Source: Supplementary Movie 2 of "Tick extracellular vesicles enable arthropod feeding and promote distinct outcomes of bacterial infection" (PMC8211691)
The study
The authors collect extracellular vesicles (small membrane-bound particles released by cells) from tick cell lines, salivary glands and saliva, characterise them, and test what they do in tick feeding and in bacterial infection of mice.

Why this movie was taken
It is part of the basic description of the vesicle preparations; companion movies show preparations from two other tick cell lines. Vesicles released by Ixodes scapularis ISE6 cells into vesicle-depleted medium were purified by stepwise centrifugation, a 0.22 µm filter and ultracentrifugation, then resuspended in PBS. They were recorded by nanoparticle tracking analysis on a NanoSight instrument (LM10 or NS300). No cells are in view, and no fluorescent marker is described. In this method, particles in liquid are lit by a laser and seen as spots of scattered light; software follows their movement to estimate size and concentration. A spot's apparent size is not the particle's true size. Single greyscale panel, 640 by 480 pixels, 240 frames; no clock or scale bar is visible, and frame interval and scale are not given.

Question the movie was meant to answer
What particles are present in this preparation, and what are their sizes and concentration, judged from how they move?

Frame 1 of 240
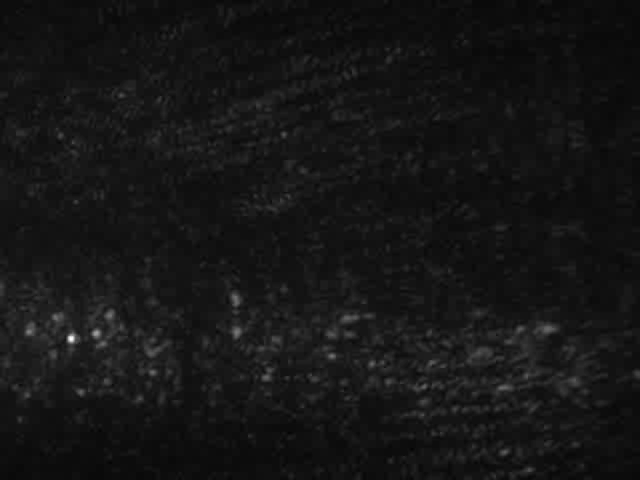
The particles in this chamber should be mainly extracellular vesicles shed by ISE6 tick cells: lipid-bilayer sacs carrying proteins and RNA. In other animal cells, such vesicles form when multivesicular bodies fuse with the plasma membrane (exosomes) or when the plasma membrane itself buds outward (microvesicles). Ticks also release vesicles in saliva, which could carry cargo into host skin. Here, separated from their cells, the vesicles have no motor of their own. Water molecules buffet them in PBS, and smaller vesicles diffuse faster, so the tracking will convert their random steps into hydrodynamic diameters, and their number per volume into a concentration.

At the start, the preparation shows a few distinct scatterers and many faint ones, mostly within one band that is probably the best-lit part of the beam. One particle far outshines its neighbours. Because scattering climbs steeply with size, it may be a larger vesicle or a cluster, although better focus or position in the beam could do the same. The fine, regular striations are probably stray laser scatter and should not be counted as vesicles. A single frame cannot show which spots diffuse freely, and scattering alone cannot distinguish vesicles from protein aggregates or lipoproteins that survived purification.

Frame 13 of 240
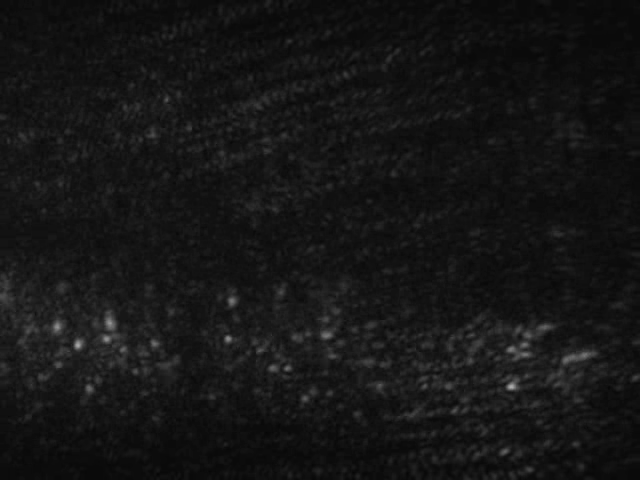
The brighter particles are now behaving as passive, freely diffusing bodies, as expected for vesicles without a motor. The brightest scatterer wanders back and forth, ending only a short way from its start, while one of a nearby pair drifts a different way from its partner. Such unshared directions argue against bulk flow as the main cause and fit independent buffeting by water molecules. A fainter particle comes up beside the brightest one and then separates again, so there is no sign that they stick or fuse; they may have passed at different depths.

The brightest particle has dimmed toward the level of its neighbours. A vesicle is unlikely to shrink this quickly, so its early prominence probably owed much to focus or position in the beam. Many fainter spots cannot be followed from one moment to the next; they may be smaller, faster vesicles, or speckle. The striations largely hold their place, supporting stray scatter. Without frame timing and scale, these steps give no diameter.

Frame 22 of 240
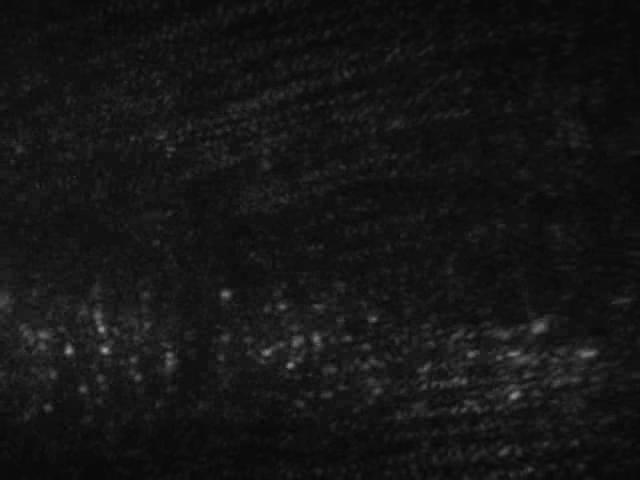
The vesicle-sized particles are still diffusing passively, and no active movement or lasting contact appears. The brightest trackable ones take short, reversing steps that net only a small displacement. Three of them end displaced toward the same side, yet along the other axis one moves opposite to its neighbours, and the wider set of trackable particles shows no clear common shift. A few random walks will often agree by chance, so flow of the PBS is not needed to explain them. It would matter, because drift left unsubtracted inflates the steps and makes vesicles seem smaller.

One bright particle fades into the haze, while another blurs and then sharpens again. Intact vesicles probably wander in depth through the thin lit, focused layer, so the set being counted keeps turning over; overlapping scatter from neighbours could also produce such flicker. Two close particles stay separate, giving no sign of aggregation. Where striations are strongest, most bright streaks flicker but hardly travel, so that signal is safer treated as stray scatter than as slow, large vesicles, although one compact spot there does shift and may be a real particle.

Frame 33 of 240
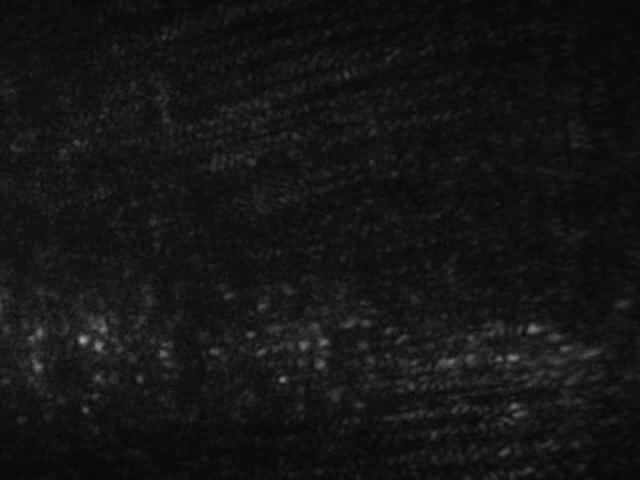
The particles keep diffusing independently, and the clearest case is a close approach that need not mean binding. One bright particle lingers, then wanders toward a neighbour, yet the two remain separate spots. Meanwhile an isolated bright particle stays almost in place but fades steadily; it has probably moved in depth, out of focus or the brightest light, rather than lost its membrane or contents. Its small net displacement beside the other's longer excursion again fits separate random walks rather than a shared current in the PBS.

A faint particle also becomes followable for a while in the dimmer liquid outside the bright band and is then lost, supporting the idea that the band reflects illumination rather than where vesicles gather. Among the striations, the compact bright spot shifts gradually before breaking into short stripes, as a real particle crossing that stray scatter would, though its size cannot be judged reliably there.

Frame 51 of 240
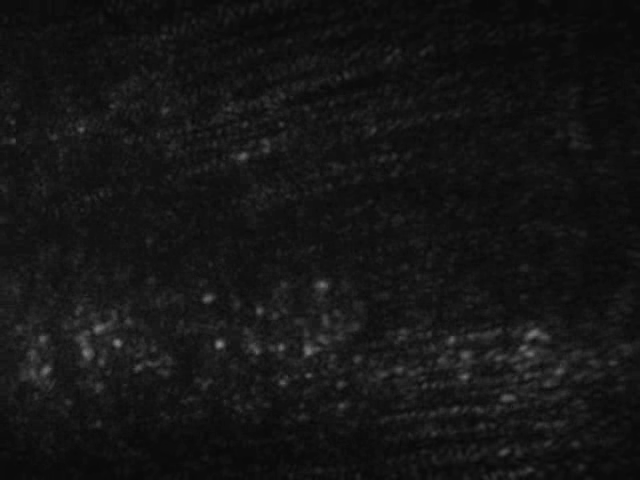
The vesicle-sized particles are still diffusing independently, and three isolated ones can now be followed long enough to compare. One jitters about nearly the same spot, while another just outside the band's bright core wanders steadily to one side before settling. A third steps outward and then partly back. A common current would carry all three alike, so Brownian motion remains the better explanation, with little shared drift. The stay-at-home particle could be larger, since drag slows bigger vesicles, but so few steps could differ this much by chance; sizing needs many tracks.

Brightness changes without any matching change in motion. The jittering particle brightens while its steps stay similar, and the third flares and then fades. Intact vesicles moving through the light and focus would do this, so brightness at one moment is a poor guide to size. The three stay apart, with no sign of aggregation. A spot brightening among the upper striations could be a particle or stray scatter.

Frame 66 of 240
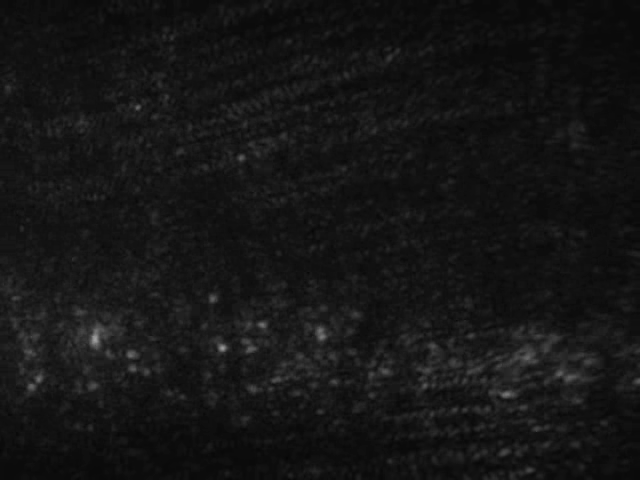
The vesicle-sized particles are still diffusing without lasting directed motion. Two isolated ones, one in the bright band and one just above it, jitter within small areas and end almost where they began. The upper one is probably the particle that earlier wandered steadily, so that excursion needs no current or special mobility. A neighbour takes a longer net path and dims before becoming distinct again. All three end slightly toward the same side, but the other trackable particles share no such shift, so chance is enough.

The new event is a close approach in a crowded patch: two bright spots draw nearer and end as one elongated spot. Overlapping images of two separate particles explain this best. In this method particles appear only as point scatterers (PMC3760651), and two touching vesicles small enough for the filter would normally share one blurred spot. Pelleting may clump vesicles in other preparations (PMC6466225), and here it came after the filter, so larger clusters remain possible. Neither binding nor fusion is shown, because only continued shared movement would suggest attachment. Tracking could meanwhile count the pair as one particle.

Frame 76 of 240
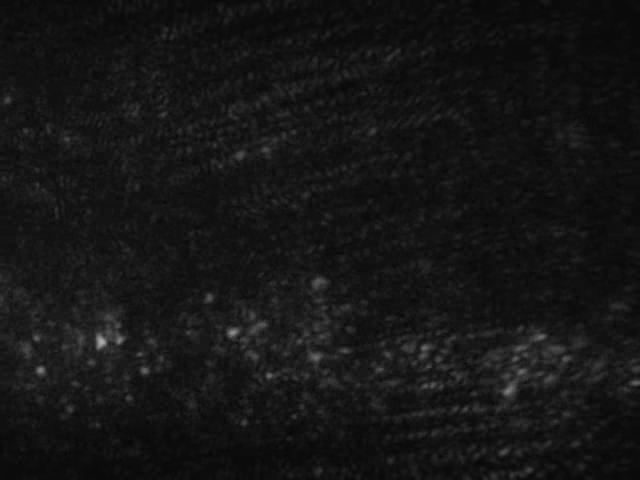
The vesicle-sized particles are still diffusing independently, and the possible clump has not persisted as a recognisable unit. The elongated spot in the crowded patch soon spreads into haze; that patch then flares, dims and brightens again, without the earlier shape travelling as a unit. Chance overlap at different depths now seems more likely than attachment, though the haze hides individual identities, so a clump turning or leaving focus remains possible.

Three traceable particles show how uneven Brownian paths can be. The one just above the band barely leaves its place. The bright particle that had been jittering below it stays put at first, then moves up and away from the crowded patch, while another approaches that patch more steadily and remains a separate spot. Opposite sideways paths argue against a shared current as the main cause, although both movers shift upward. The late move weakens the earlier idea that small steps marked this jittering particle as larger.

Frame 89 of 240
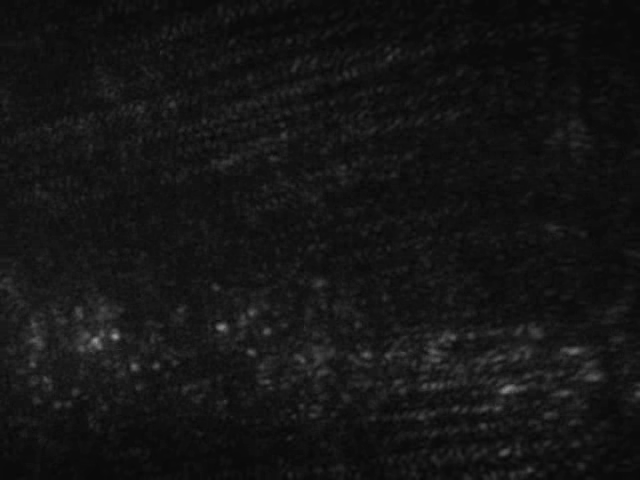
The vesicle-sized particles go on diffusing passively, and two neighbouring pairs now give more evidence on clumping. Below the bright band, a blurred, elongated spot resolves into two distinct particles that move apart, so it was more likely an optical overlap than two joined vesicles. In the crowded patch, two spots stay side by side for most of the interval. They shift slightly the same way, but the lower one drops while its partner rises before their heights draw closer again. Their centres end about three spot widths apart. Each spot is light blurred well beyond the vesicle itself, so this gap is many vesicle diameters: these are two neighbours, not touching vesicles.

The bright particle nearer the centre steps sideways, pauses and then moves up, staying separate from a neighbour that wanders on its own path. The particle just above the band lingers, dims and also rises late. The particles below hardly follow, and the trackable set as a whole does not rise, so two independent walks explain this better than drift of the PBS.

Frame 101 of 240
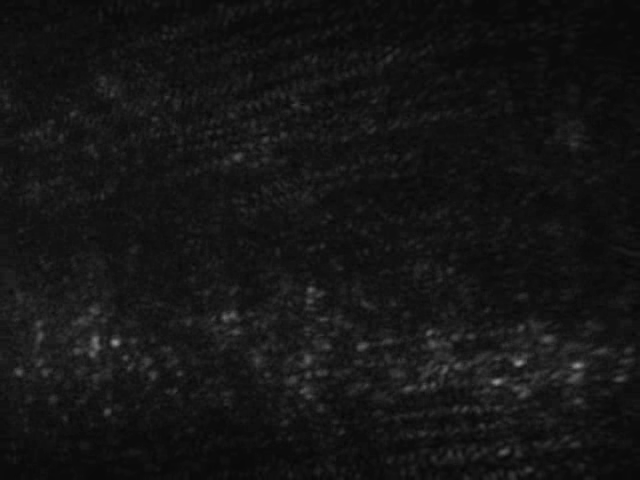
The vesicle-sized particles continue to diffuse passively, and the pair in the crowded patch keeps behaving as two separate neighbours. Its two spots close to about two-thirds of their starting gap, then separate to the original spacing or slightly more while staying distinct. Even at the closest point their centres lie about two spot widths apart, too far for touching vesicles, and a joined pair would not change its spacing so freely. They remain neighbours throughout, most simply because both have taken small net steps in a short time.

The bright particle nearer the centre creeps upward and then slightly sideways, while the sharper-edged of the crowded pair barely leaves its place, so strong shared drift of the PBS remains unlikely. The central particle ends beside another spot in a broad, two-lobed shape, a new close approach that does not show contact. The particle above the band dims until it cannot be followed, and the pair below blurs, with perhaps one member briefly returning; both probably reflect changes in depth.

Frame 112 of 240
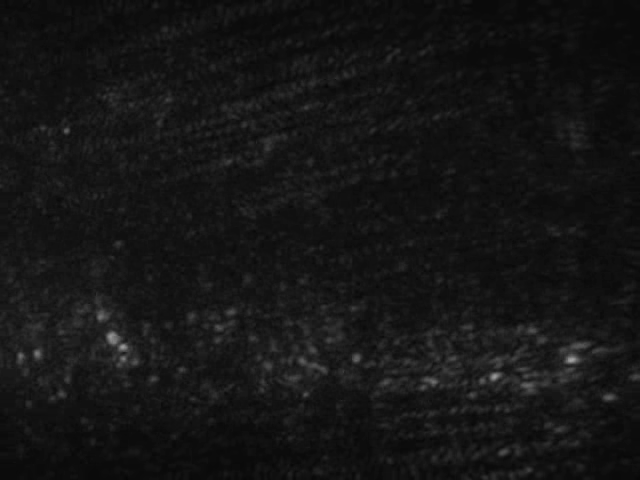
The two vesicle-sized particles in the crowded patch make their closest approach yet, and still do not show fusion. They draw together, appear briefly as one brighter spot, then separate into distinct spots lying along a slanted line rather than side by side. Fused membranes would not be expected to part again, so the added brightness is better explained by overlapping scatter. Identities are uncertain after the overlap, but once the spots are clearly resolved they are too far apart to be touching vesicles. The new slant therefore most likely means one particle passed the other at a different depth. Further spots just above and below make a short chain, probably chance crowding of separate particles. Tracking may count such a group as fewer particles.

The central two-lobed shape separates briefly, then fades into haze, giving no sign of lasting attachment. Far above the band, a small, sharp spot stays nearly in place and edges downward; it is probably a real particle, again suggesting that vesicles are not confined to the bright band.

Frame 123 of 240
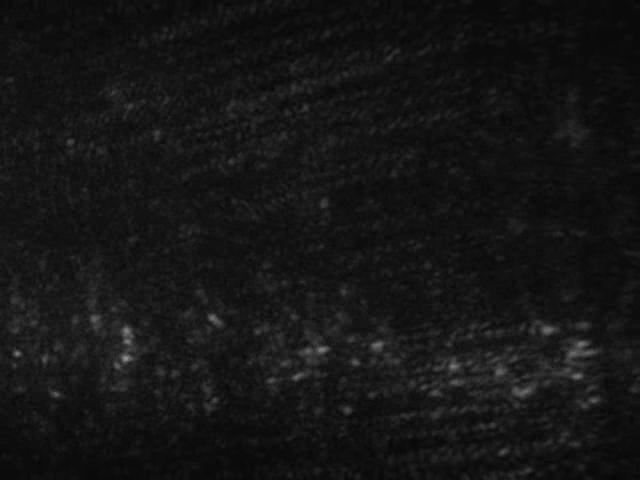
The vesicle-sized particles keep diffusing passively, and the crowded group now looks like several neighbouring particles rather than an aggregate. Its slanted chain stretches, draws in again, spreads sideways, and ends as a nearly upright row of distinct spots. A firmly joined cluster could turn as a whole but should not change its internal spacing this much. Vesicles in contact would also blur together rather than appear as separate spots.

A second, smaller group forms to one side. A single bright spot becomes two-lobed, looks almost single again, splits into two close spots, then ends elongated along a different slant. Two separate vesicles repeatedly overlapping in view would do this. A touching pair tumbling together is a poor fit, because lobes that can be told apart are already wider apart than two vesicles in contact. A true doublet would probably pass as one slightly brighter spot.

This group creeps one way while a particle nearer the centre drifts the opposite way, arguing against one shared current. The small particle far above the band sinks slightly, then lingers; its continued followability strengthens the case that it is real.

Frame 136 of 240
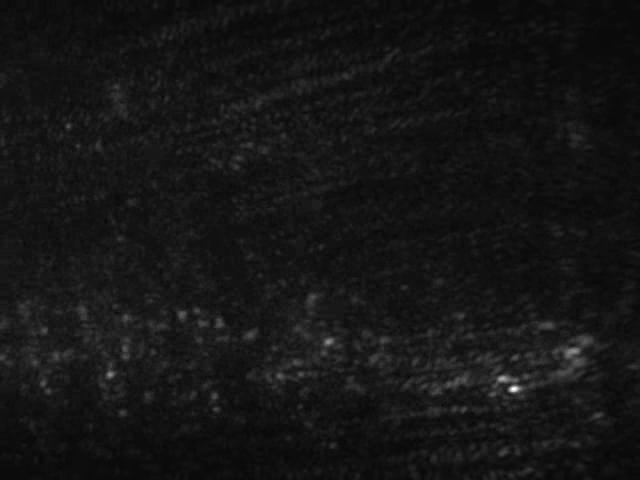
The vesicle-sized particles are still diffusing independently, and the two-lobed spot beside the crowded group has not kept its identity. Its elongated shape fades into haze, and a loose row of separate spots then appears nearby. That fits chance overlap better than any lasting association, although a pair leaving focus while others drift in would look similar.

The nearly upright row also breaks up: one particle brightens, then creeps downward and slightly sideways while its former neighbours blur into haze. Meanwhile a small, sharp particle far above the band edges upward, so one shared current in the PBS cannot explain both.

Among the striations, two brighter spots approach from about twice their final separation and end as a slanted pair, though one of them briefly looks double on the way. They shift while the surrounding stripes largely hold their place, so they are probably real particles in stray scatter. They remain distinct at the end, and the lower one's late flare more likely reflects focus, illumination or interfering scatter than growth or fusion.

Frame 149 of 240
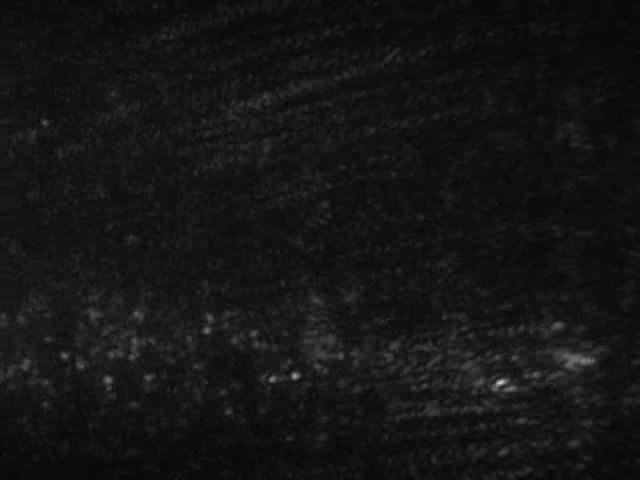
The vesicle-sized particles are still diffusing passively, and three that can be followed again behave differently. The small one far above the band wanders steadily sideways. A dim one below the band creeps the opposite way, while a bright one in the band jitters around nearly the same spot. A uniform current cannot explain this, although the PBS could move differently in different parts of the chamber.

Below the band's centre, one particle holds its place and a second becomes distinct close beside it, without a clear approach path. It probably came into focus from another depth, so it looks like a new neighbour rather than a bound partner. The bright particle above them fades into haze.

The slanted pair among the striations barely travels, but its two lobes trade brightness, merge, separate and end as one main streak. The last note was too confident that these were two particles: a single vesicle crossing the stray-light fringes could look the same, and tracking could miscount it.

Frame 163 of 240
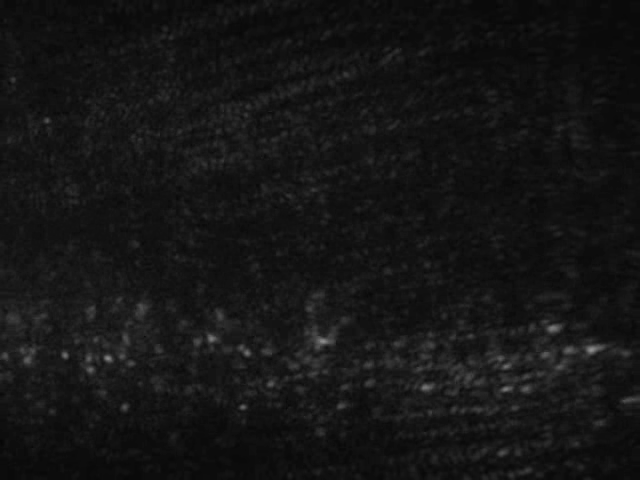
The vesicle-sized particles are still diffusing passively, and a reversal shows why a short run in one direction is not transport. The small particle far above the band moves sideways, turns back past its starting place, and ends close to it. A dim one below the band meanwhile keeps creeping toward the centre, and in the crowded part of the band another barely leaves its place. Uniform flow of the PBS would carry all three alike, so their unequal paths again fit separate random walks.

The close pair below the band's centre loses its brightness early. A faint spot lingers near the first member's place, but the second cannot be followed; they probably changed depth separately, giving no evidence of binding.

Among the striations, the slanted pair splits, fades into the stripes, then its lower spot flares near the same place and dims into two side-by-side spots. A broad bright patch beside it also resolves into separate spots. Flicker with so little travel fits vesicles seen through interference fringes, or fringes alone, so any count there remains unreliable.

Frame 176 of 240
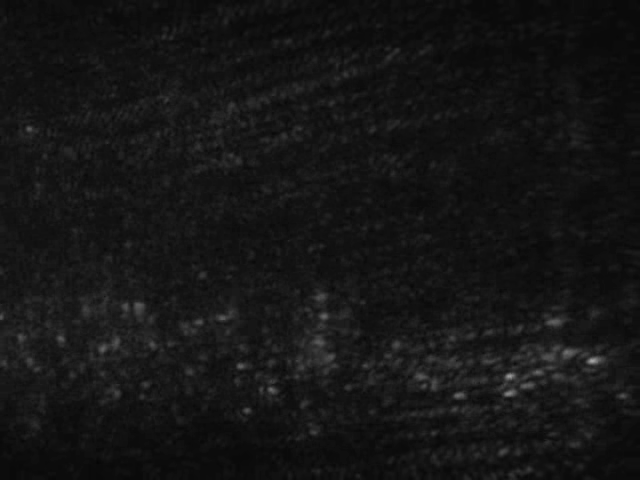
The vesicle-sized particles are still diffusing passively, and their differing paths again suggest Brownian motion more than a shared current. The small particle far above the band, which had just doubled back, now wanders outward past its recent range and finally sinks; its path is uneven rather than steered. Meanwhile a sharp particle just below the band steps back and forth and ends near its start, so strong uniform flow of the PBS is unlikely.

At the band's upper edge, one bright particle creeps a little, then appears as two close spots. A vesicle splitting is improbable in cell-free PBS; a neighbour coming into view, or an overlapping pair becoming resolved, is likelier.

Among the striations, two bright streaks draw slightly together, separate to nearly twice that gap, then approach again. That argues against a rigid doublet, if they are particles at all. The lower side-by-side spots lose one member, fade, and reappear as an upright pair, so fringes still obscure identity and counting there.

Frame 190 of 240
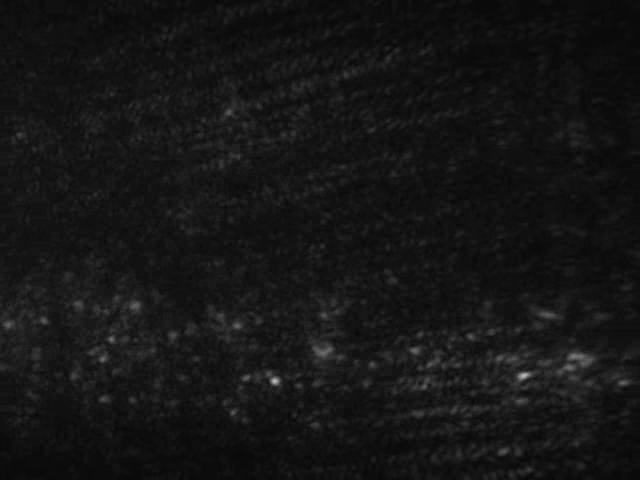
The vesicle-sized particles are still diffusing passively, and their brightness again changes more than their position. Just below the band, the sharp particle that had been stepping back and forth barely travels, then rises slightly as it flares to become one of the brightest scatterers. Drift into better light or focus is likelier than growth. Its lower neighbour wanders sideways and softens into an uneven, two-lobed blur, probably by leaving focus.

At the band's upper edge, the two close spots return to one that stays near the same place. This favours a neighbour passing through view over a vesicle splitting. The particle far above the band lingers, dims and edges outward.

Among the striations, the two streaks draw together and end as one broad patch, showing overlap but not fusion. The lower upright pair becomes a patchy ring, then separate spots, the upper of which flares. A particle going out of focus can form such a ring, but interference among fringes can too, so counts there remain unreliable.

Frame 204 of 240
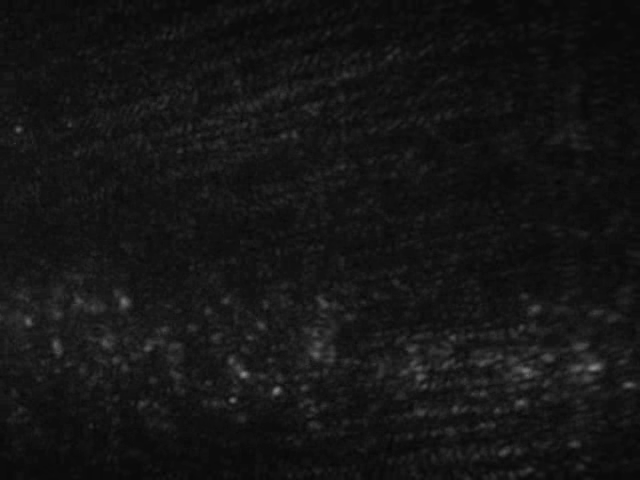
The vesicle-sized particles are still diffusing passively, and a new neighbour below the band comes into view without becoming a partner. Beside the sharp particle that had flared, a faint spot brightens until it briefly outshines it, then fades and returns as a slanted, two-lobed shape. The gap between them widens to nearly twice its narrowest, so they are not a rigid doublet. Their out-of-step brightness fits separate movements through focus and light; the late two-lobed shape could be a third vesicle overlapping in view.

The sharp particle sinks slightly and recovers only part of its brightness after dimming, while a smaller spot beneath it rises, so no single current carries both. The particle at the band's upper edge creeps sideways and ends elongated, again probably by overlap. The one far above the band sharpens close to its former place.

Among the striations, a spot nearer the centre flares and fades without travelling, so it remains uncountable.

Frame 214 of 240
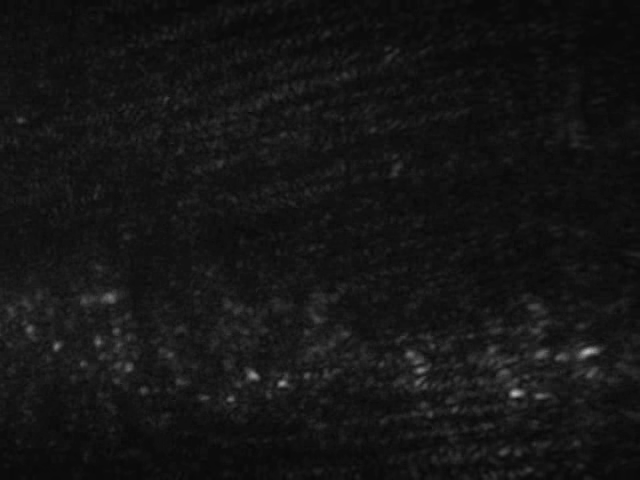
The vesicle-sized particles are still diffusing passively, and one bright spot among the striations now looks like a real particle. The outermost bright streak rises steadily while the surrounding stripes largely hold their place; stray scatter alone would not readily do that. Some particles in this region can therefore probably be followed, although the fringes still distort their shape and brightness.

Nearer the centre, another spot flares abruptly, dims and brightens again with little travel. A companion appears above and beside it, then ends level with it. Their centres lie several spot widths apart, far beyond the reach of two touching vesicles, so two particles flickering through fringes are likelier than a tumbling doublet.

Below the band, the sharp particle rises slightly while its neighbour sinks and then partly recovers. Both edge the same way sideways, but the small spot beneath barely moves, so strong shared drift remains unlikely. Their spacing narrows without contact, again showing no binding.

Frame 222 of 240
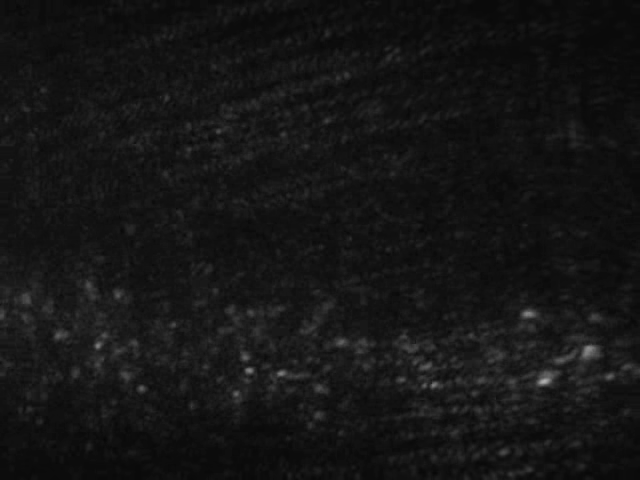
The vesicle-sized particles are still diffusing passively, and the two spots among the striations move apart like separate particles. Their spacing widens by about half. The inner one dims, reappears brightly lower down and is lost, while the outer one stays visible, then brightens and rises. A gap that starts at several spot widths and keeps growing rules out touching vesicles, if the same particles are followed throughout.

The outermost streak rises a little more, appears as two stacked spots, then merges into one broad spot near its starting height. Its rise was therefore no sign of sustained transport. The split could be two overlapping particles or one seen through fringes; fusion is not shown. Above them, a hazy patch sharpens late into a compact spot, probably a vesicle coming into focus.

Below the band, the sharp particle and its neighbour rise while barely moving sideways, and the smaller one beneath also rises but moves toward them. The wider set of trackable particles shows no clear shared rise, so these few agreeing walks do not establish drift. The particle far above the band rises, then fades from view.

